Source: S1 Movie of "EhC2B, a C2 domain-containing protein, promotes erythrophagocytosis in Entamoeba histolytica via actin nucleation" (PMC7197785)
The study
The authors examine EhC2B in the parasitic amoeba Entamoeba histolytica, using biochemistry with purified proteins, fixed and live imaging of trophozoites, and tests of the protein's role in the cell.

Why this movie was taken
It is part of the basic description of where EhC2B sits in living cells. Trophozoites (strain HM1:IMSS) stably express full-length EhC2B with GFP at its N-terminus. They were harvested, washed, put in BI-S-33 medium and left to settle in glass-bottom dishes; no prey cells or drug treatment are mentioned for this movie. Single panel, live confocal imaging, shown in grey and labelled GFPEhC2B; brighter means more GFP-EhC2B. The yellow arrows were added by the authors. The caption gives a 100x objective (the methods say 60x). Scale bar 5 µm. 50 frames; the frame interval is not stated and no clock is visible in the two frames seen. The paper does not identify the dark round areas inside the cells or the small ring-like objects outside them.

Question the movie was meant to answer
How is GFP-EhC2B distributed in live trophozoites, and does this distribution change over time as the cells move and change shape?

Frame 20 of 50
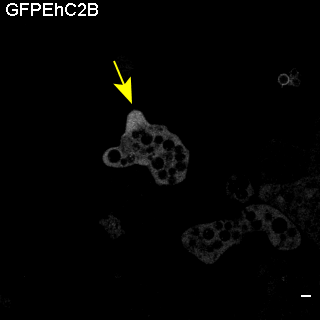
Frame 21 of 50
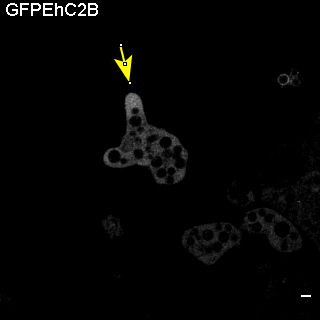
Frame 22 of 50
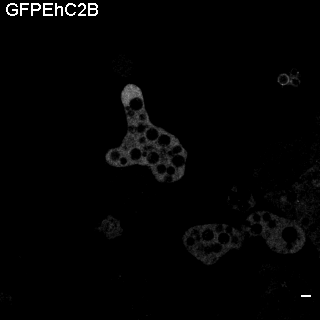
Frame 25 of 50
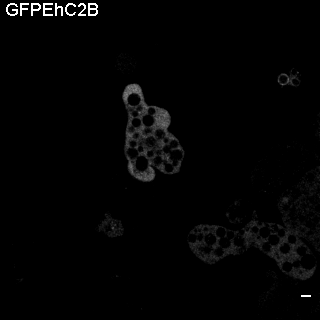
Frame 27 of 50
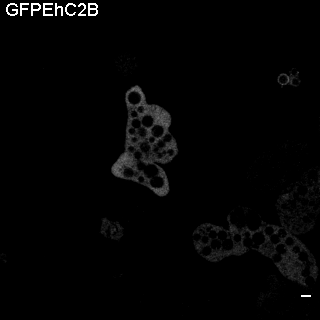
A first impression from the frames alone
The pseudopod divides into a bright clear cap and a dimmer shaft with a sharp border at the leading vacuoles. Seen: the bright cap ends abruptly at the first vacuoles (22-24, 31, 36). The shaft cytoplasm behind is near body level, although the pseudopod in frame 30 was filled almost evenly one frame earlier. A freely diffusing protein should smooth such a step unless it is bound, rapidly exchanged, or excluded by structure behind the border. Inference: the cap may be a gel-like, organelle-free zone (hyaline cap) holding EhC2B. It may instead be cytosol free of unresolved vesicles. If only unresolved organelles diluted the body signal, the roughly 1.8-fold contrast would require about 45% of the apparently clear body cytoplasm to be inaccessible, which is testable. Thickness is a third explanation.

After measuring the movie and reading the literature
Bright clear cap on advancing amoeba pseudopods
In one crawling Entamoeba, the clear tip of each of five growing pseudopods was about 1.5 to 2.5 times as bright in GFP-EhC2B as the vacuole-filled part behind it, with a border usually a few micrometres wide; whether this is binding to an actin-rich cap or a simple volume effect is untested, because there is no free-GFP control in a live cell.

Entamoeba trophozoites crawl by pushing out blunt pseudopods whose tips are briefly free of granules before vacuole-filled endoplasm streams in. Is GFP-EhC2B divided between such a tip and the shaft behind it, and why? The deciding tests cannot be run on these data: free GFP or mCherry in the same live cell, a z-stack, and an actin reporter. The division is seen; its cause is untested.

In the brighter trophozoite the cap exceeded the shaft in 13 of 13 fits over five pseudopods, by 1.5-2.5 fold, using only cytoplasm away from vacuoles and edges. It is not saturation or repeated frames, but clipped background may inflate the ratios. The dimmer trophozoite shows no comparable cap, so the measured claim covers one cell. Bright fronts are visible in five of five other movies, but no border was measured there.

Two details fail. The border is 2.5 um or wider in 11 of 13 fits, against about 1 um for the cell edge, and the two sharp cases have vacuoles hiding the transition. And frame 30 was not evenly filled: it already fell from about 88 to 50, starting in clear cytoplasm.

Resolved vacuoles alone do not explain the cap: all nine large clear patches in the dim cell are at 0.99-1.09 of its mean, and many in the bright cell are dim, though some may be nucleus or retracting rear. A trapped remnant is unlikely, as one bleached S3 cup regained its excess within about a minute. That shows a maintained partition, not binding.

The paper tilts the balance slightly. Actin coincides with EhC2B in the pseudopods of the two fixed cells shown, and binding-mutant lobes are not obviously bright. Against this, the one fixed free-GFP cell has a protrusion that looks brighter, larger clear patches tend to be brighter, and signal falls as vacuoles enter. I infer a transient actin-rich hyaline cap retaining EhC2B reversibly, at about 50%, with volume exclusion alone at about 35%.

The caps are not new: S7 Fig is this sequence, with a clock giving about 4.6 s per frame, and Fig 3E plots near two-fold enrichment in 50 cells. What is left is the measured border and a filled cap where the text says underneath the membrane. Organelle-free, actin-rich fronts with the same volume caveat are known in coronin-null Dictyostelium, and EhCoactosin sits with actin in Entamoeba pseudopods. This is a new case of a known kind, of modest interest.

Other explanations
1. Accessible volume only (unresolved vesicles and out-of-plane vacuoles dilute the shaft): about 35%. For: brightness falls as vacuoles enter; fixed free GFP also looks a little brighter in 1 of 1 protrusion shown; larger clear patches tend to be brighter, r=0.38 over 121 non-independent patches. Against: 9 of 9 large clear patches in the dim cell are 0.99-1.09 and many in the bright cell are at or below body level, though nucleus and retracting rears may be among them; mutant lobes not clearly bright. A true ratio of 1.8 would need about 45% inaccessible volume, less if clipping inflated it.
2. Thickness or focus: about 5%. Confocal section; in f40 an older arm at 55 stands beside a new cap at 96. No z-stack.
3. Black-level clipping as sole cause: under 5%; it can inflate the ratio but not choose the place.
4. A physical barrier at the border: about 5%. The S3 cup refilled and the paper reports t1/2 4.44 s (Fig 3L); exchange across an S1 border was not measured.

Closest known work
PMC7197785 (source, opened, nearest): same frames, same bright caps, about two-fold, with actin. Left as new: measured border width and position, bulk cap instead of membrane lining, dim patches that are vacuole-free.
PMC13064307 (opened): Dictyostelium coronin-null cells have an ER-free, F-actin-rich hyaline front, brighter in GFP-actin and LimE; the authors say brightness may be more actin or exclusion from ER. Same phenomenon and confound; different species, probe, and an enlarged mutant zone.
PMC4161475 (opened): EhCoactosin co-localises with F-actin in E. histolytica pseudopods and cups; no border analysis in the passages read.
PMC3531509, PMC8914023, PMC5800805: seen only as search results.

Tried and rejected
First segmentation picked the text label and was discarded. Patch brightness against patch size, as a vacuole-dilution signature: weak positive correlation, r=0.38 over 121 non-independent patches, mildly favouring the volume rival. Exponential fits of cup recovery (t1/2 33-42 s) were not used: the cup changed shape, plateaus were extrapolated, and they disagree with the paper's 4.44 s. The dim cell as a control: no comparable cap, but fronts and rears could not be assigned and it sometimes merged with or fragmented from its neighbour. S6 gave only a whole-cell spread (98th/75th percentile 1.42-1.56), not a cap/shaft ratio.

